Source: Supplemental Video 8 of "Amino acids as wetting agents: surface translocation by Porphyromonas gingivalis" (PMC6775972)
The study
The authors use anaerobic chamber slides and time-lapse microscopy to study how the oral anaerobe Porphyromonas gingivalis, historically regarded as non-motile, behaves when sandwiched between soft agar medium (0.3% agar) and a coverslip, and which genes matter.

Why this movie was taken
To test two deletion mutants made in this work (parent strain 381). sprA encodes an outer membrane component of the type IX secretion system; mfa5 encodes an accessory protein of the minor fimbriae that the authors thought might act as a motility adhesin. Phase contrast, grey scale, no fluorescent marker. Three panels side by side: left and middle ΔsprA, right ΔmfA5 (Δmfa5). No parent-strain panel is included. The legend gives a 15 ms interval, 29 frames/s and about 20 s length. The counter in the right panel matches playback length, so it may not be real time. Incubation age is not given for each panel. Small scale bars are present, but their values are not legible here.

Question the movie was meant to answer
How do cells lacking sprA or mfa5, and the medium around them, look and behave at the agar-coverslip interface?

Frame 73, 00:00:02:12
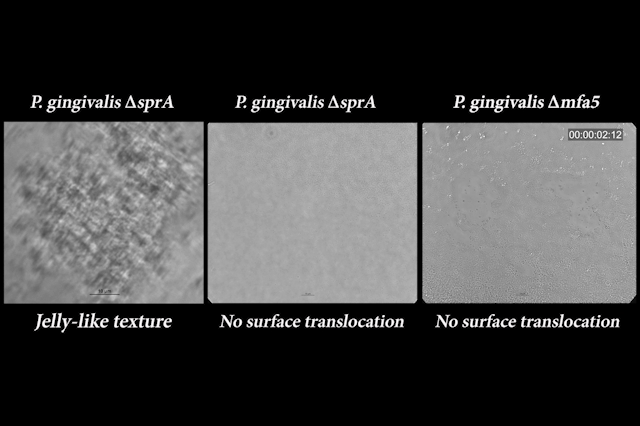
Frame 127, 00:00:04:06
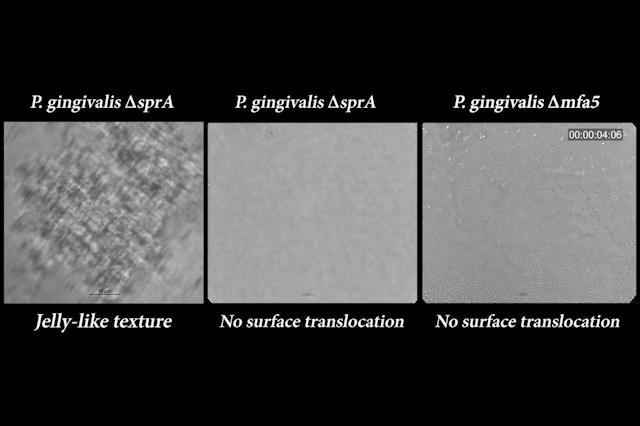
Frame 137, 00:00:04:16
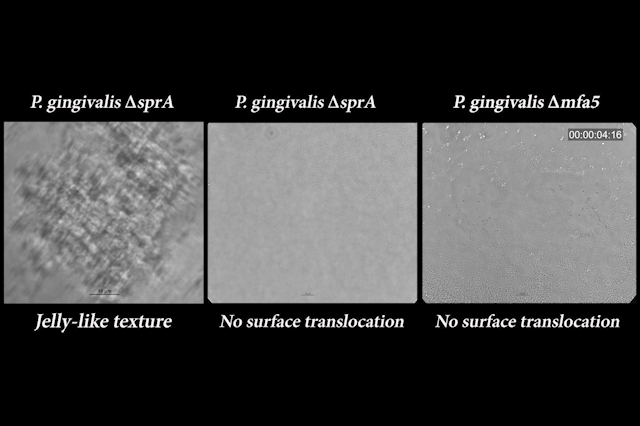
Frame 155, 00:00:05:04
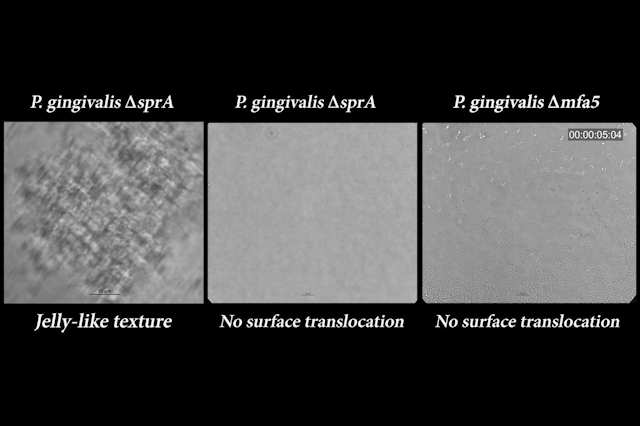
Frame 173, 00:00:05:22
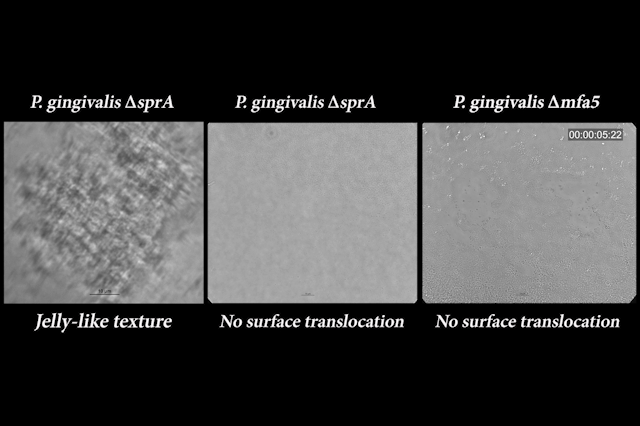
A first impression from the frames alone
ΔsprA material deforms unevenly and reversibly as one connected body. Seen: the mass swings inward and outward along one line. In the largest swing the bright patch near the outer upper border moves nearly a quarter of the scale bar's length, the upper dark patch about a seventh and lower patches about a sixteenth. Patches keep their neighbours and end close to their starting places. Known: sprA loss blocks type IX export, including gingipains. Inference: a weak, poorly anchored gel, perhaps undigested protein, matrix or cells, is being pushed from outside. The background expects altered texture but not a mechanical phenotype. A matched parent is missing, so the link to sprA is unproven.

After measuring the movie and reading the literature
Mutant-colony jelly stretches and squashes as one body
In the single filmed field of P. gingivalis lacking the secretion gene sprA, the cell-laden jelly repeatedly squashes and stretches along roughly one diagonal (over 0.5% in 29 of 51 image steps, at most 2.3%) and ends close to where it began, but nothing filmed shows what pushes it or that losing sprA makes it soft.

What is missing comes first. Only one moving field of the sprA mutant exists, and no parent, complemented or cell-free mass was filmed under the same push. Why the material is soft, and what moves it, are therefore untested.

Porphyromonas gingivalis without SprA cannot export type IX cargo such as gingipain proteases. The authors report that the agar around such colonies became "jelly-like" while cells stayed still. The question was whether the mass in the left panel truly deforms.

It does. The panel holds 52 distinct images and the clip restarts at frame 467, after the reader's window. Patches were tracked after imposed shifts and stretches had been recovered correctly. A model allowing stretch predicts unused patches better than a rigid shift in 50 of 51 images. Strain exceeds 0.5% in 29 of 51 steps; all 29 are close to one-directional, and all 29 pair the same direction of swing with compression. In the largest, frames 352 to 361, strain is -2.3% and the upper right moves 7 pixels, or 2.3 um, while the left edge hardly moves. Patches finish a median 0.3 pixels from their start.

Some measurements cut against a simple story. A gradient along the image's horizontal axis alone predicts almost as well as the full model (0.064 against 0.059), as a rolling-shutter skew might. I still think that unlikely (10%), because skew from random vibration should not be locked to overall translation, and here it is (r = -0.98). Sharpness varies slightly with the swing, and much image change is not explained by the warp. Shear with depth could mimic in-plane strain.

Other recordings lack it, but none is matched. The antibiotic-treated colony moves under 0.05 pixels, although an imposed 1.2% deformation is found there. The fimC mutant only drifts. The P. intermedia panel and the other two panels here are effectively stills. Wild-type pseudofilaments could not be tracked.

The best reading is passive deformation of a soft, connected, partly anchored body (about 70%). That sprA loss causes the softness is weak (about 20%): 0.3% agar is soft anyway.

The source names the texture, but the passages and figures opened do not show or measure the motion. Its protease-inhibitor picture, a compact colony, fits the idea of undigested surroundings without testing stiffness. Gingipain loss is known to alter biofilm strength and biofilms are known to be viscoelastic. What remains new is a strain measurement in one field. Beads and a controlled push on parent and mutant would decide it.

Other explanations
1) Rigid stage or camera shift: rejected as the whole story; affine predicts held-out blocks better in 50/51 images. Rigid rotation: rejected, 48/51. 2) Vibration with rolling-shutter skew on an sCMOS: ~0.1; x-only gradient is the closest rival model (loses in 42/51 but by a small margin), yet random-phase vibration should not lock translation to gradient (29/29 steps, r = -0.976; inference). 3) Focus breathing/zoom: ~0.05; zoom loses in 47/51 and rotation+zoom in 43/51, and imposed isotropic zoom is read as isotropic. Sharpness changes 0.8% with the swing, so a small axial part is possible. 4) Depth-graded shear of a thick mass seen from below, rather than in-plane strain: ~0.3, also a soft body; slope vs local sharpness only r = 0.38. 5) Ordinary softness of 0.3% agar, or a loosened chamber or fluid pocket, unrelated to genotype: ~0.5 as cause of softness. 6) Active cell-driven motion: ~0.05; one global mode. 7) Loop artefact: real, but starts at frame 467, after the window.

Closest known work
Nearest: PMC6775972 (source, opened): names the jelly-like texture in this same movie; what is left as new is only the measured reversible, near-uniaxial strain in one field. PMC2697998 (opened): gingipain and fimbria mutants; Rgp-mutant biofilm thick but fragile to sonication; no sprA, no reversible strain. PMC9505793 (opened): same soft-agar assay, strain 381 delta-sprA migrates little with cortisol; no jelly or mechanics in passages read. PMC5460257 (opened): bead microrheology, viscoelastic Pseudomonas fluorescens biofilm. Not opened, abstract openings only: PMC6367333 (PPAD loss enhances strain 381 biofilm), PMC4175972 (Tannerella type IX mutants, more biofilm).

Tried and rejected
Looped and held frames: restricted to 52 unique images. Rigid, rotation, zoom, and row- or column-only gradients: compared on held-out blocks; x-only gradient came close and is reported as against. Aperture bias from streaky texture: two imposed deformations recovered. Warp test: residual 7.50 (none), 5.67 (translation), 5.24 (affine), 5.14 (cubic); remainder unexplained. In-movie panels as controls: rejected, they change almost only at every ~29th frame, as codec refreshes would. P. intermedia in Video 7: dropped as a control, effectively a still. Video 9 pseudofilament mode (51%): monotonic drift, correlation with time -0.98. Background medium: not reliably trackable (minimum NCC 0.41).

